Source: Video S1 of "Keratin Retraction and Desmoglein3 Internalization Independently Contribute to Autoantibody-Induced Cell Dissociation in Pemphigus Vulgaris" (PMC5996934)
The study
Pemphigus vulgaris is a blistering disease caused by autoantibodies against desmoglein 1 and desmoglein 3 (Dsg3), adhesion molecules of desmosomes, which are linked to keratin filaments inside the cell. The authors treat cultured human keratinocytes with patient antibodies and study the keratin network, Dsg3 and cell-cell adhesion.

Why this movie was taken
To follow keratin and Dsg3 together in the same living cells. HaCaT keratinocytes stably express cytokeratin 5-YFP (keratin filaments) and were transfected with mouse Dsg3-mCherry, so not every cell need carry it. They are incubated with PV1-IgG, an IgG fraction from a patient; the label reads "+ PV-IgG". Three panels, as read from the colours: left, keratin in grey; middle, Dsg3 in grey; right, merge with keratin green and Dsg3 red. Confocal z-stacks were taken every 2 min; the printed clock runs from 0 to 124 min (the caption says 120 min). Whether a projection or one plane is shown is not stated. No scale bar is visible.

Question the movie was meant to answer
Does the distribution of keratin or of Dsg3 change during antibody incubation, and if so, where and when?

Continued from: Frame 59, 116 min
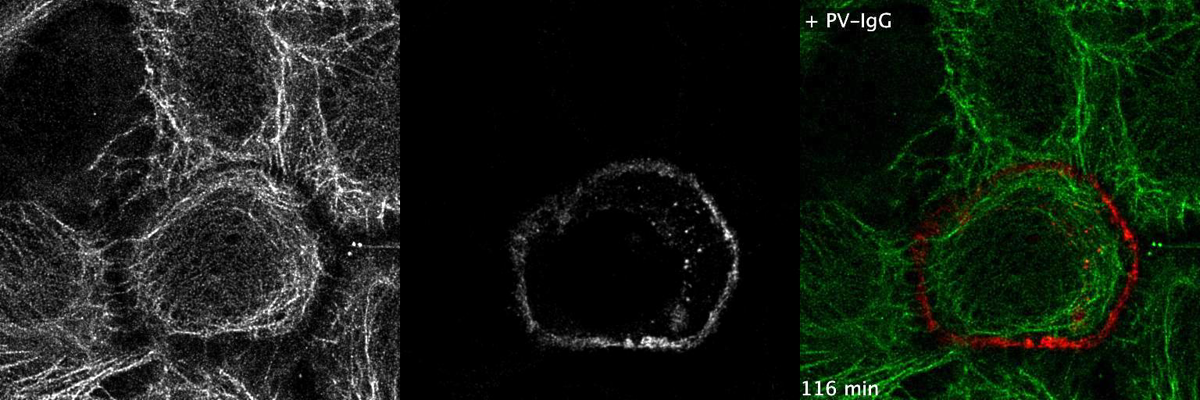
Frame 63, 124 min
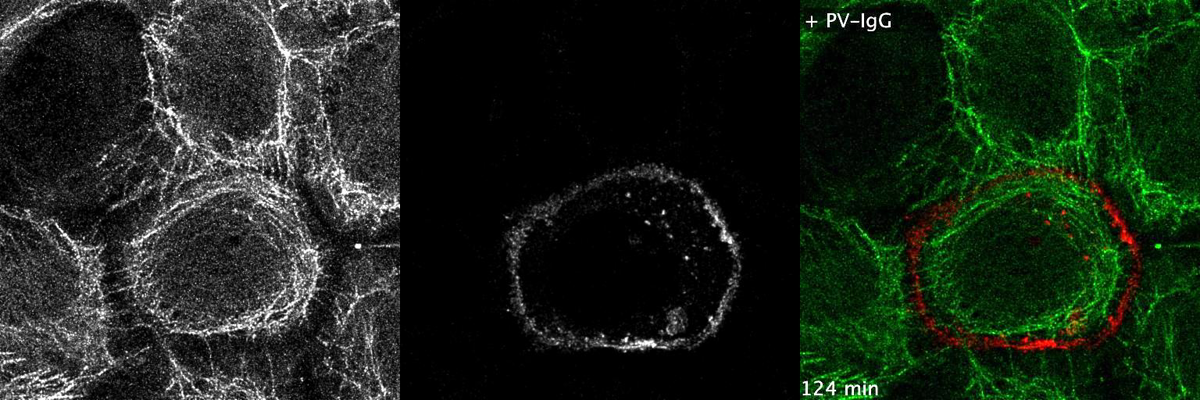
The central cell ends the recording with Dsg3 still enclosing it and keratin thinned behind its right-hand, lower and left borders, but still dense behind the upper one. Along the lower border keratin close to the rim is down to about a third of its starting level relative to the cell's interior.

One stout keratin bridge to the left neighbour, at the top of their gap, is continuous at 116 min, weak at 118 and missing from 120 on, leaving the central cell's bundle with a free-looking tip. The strand at the upper right corner is also gone from 120 min. Desmosomal anchors may have failed, but both links vanish just as the outer keratin dots become one and faint Dsg3 reappears over the nucleus, so a shifted plane is at least as likely. Thin strands lower in the left gap still span it, so coupling is reduced at most.

The Dsg3 clumps along the lower border spread into a flatter band that stays about twice as bright as the typical rim, and the spot on the right-hand rim is bright again. Dsg3 has thus become lastingly uneven without a fall in total rim signal. The lower internal compartment looks ring-like, as Dsg3 on the membrane of a large vesicle would.

Overall, the right-hand keratin gap was there from the start and widened mainly between 30 and 60 min; loss behind the lower border came late. Keratin reorganisation therefore seems not to require gross Dsg3 depletion, though one overexpressing cell without an untreated control cannot establish PV-IgG as the cause.

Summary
In these keratinocytes, desmosomes hold keratin networks of neighbouring cells in register: Dsg3 adheres outside, and plaque proteins tie it to filaments inside. At 0 min, the central cell's keratin fans toward its left border and runs along its lower one, within a nearly continuous Dsg3-mCherry rim; its right-hand border is already keratin-poor. Between about 10 and 30 min the section inside the rim shrinks by roughly 12%, with membrane and keratin moving together on the right. From 30 to 46 min the right-hand membrane advances again but keratin does not follow, and neighbours' keratin recedes on the other side. From about 50 min a narrow cleft parts the central and upper networks, although keratin stays dense just behind that border. Between 76 and 124 min, coupling to the left and upper neighbours appears concentrated at discrete keratin strands, probably held by surviving desmosomes, and late on keratin thins behind the lower border too. Dsg3 encloses the cell throughout, but from about 64 min it concentrates along the lower border, and from about 90 min at a right-hand spot, while the upper left rim dims. Its internal puncta, present from the start, keep reshuffling without a traceable origin at the membrane.

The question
Yes, both distributions change, but the cause stays open. Keratin: the right-hand gap exists at 0 min and is widened by 46–60 min; the left gap clears between about 76 and 90 min; keratin near the lower border falls mostly after 100 min, to about a third of its starting level relative to the interior. Dsg3: no net loss from the rim is measurable, but unevenness around it rises by about half between the first 30 and last 30 min, with the lower enrichment lasting an hour (64–124 min). This fits the keratin retraction and Dsg3 clustering reported in fixed keratinocytes against control IgG (PMC5472593), but not yet their Dsg3 depletion. Uptake is unproven. Focus shifts, membrane tilt, a single labelled cell and no control IgG prevent attributing either change to PV-IgG. In the study's companion movie, keratin-poor gaps beside Dsg3-lined borders are also seen by 22 min of the inhibitor D4476 alone, before any IgG, so a gap in such a recording is not by itself an antibody effect.

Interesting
Keratin reorganises on both sides of contacts, including in neighbours without visible Dsg3-mCherry. Retraction may therefore not require overexpressed Dsg3, or one cell's retraction may affect the next. I am fairly sure of the pattern, not its cause. Mosaic cultures with Dsg3 knockout cells, with PV-IgG or control IgG, would test this.

Keratin widens its gap on the right before Dsg3 gathers into lasting patches, and the lower Dsg3 patch forms before keratin thins behind it. So the order may differ between borders. I am moderately confident of the timing in this cell. Recording the rim in full z-stacks, with control IgG, would separate redistribution from tilt.

Keratin bundles end in parallel prongs or bridging strands at a few points (90–124 min). These probably mark surviving desmosomes bearing more tension. I am moderately confident. Live desmoplakin imaging, laser cutting of strands and myosin inhibition would test it.

Compact keratin dots persist where the two right-hand neighbours meet the central cell. A thin keratin-positive thread between those neighbours becomes distinct at 28–30 min and points at the corner where Dsg3 brightens. They could be keratin on a stretched junction or membrane tether, but the dots were present at baseline. Confidence is low. A membrane dye, desmoplakin staining and correlative electron microscopy could identify them.

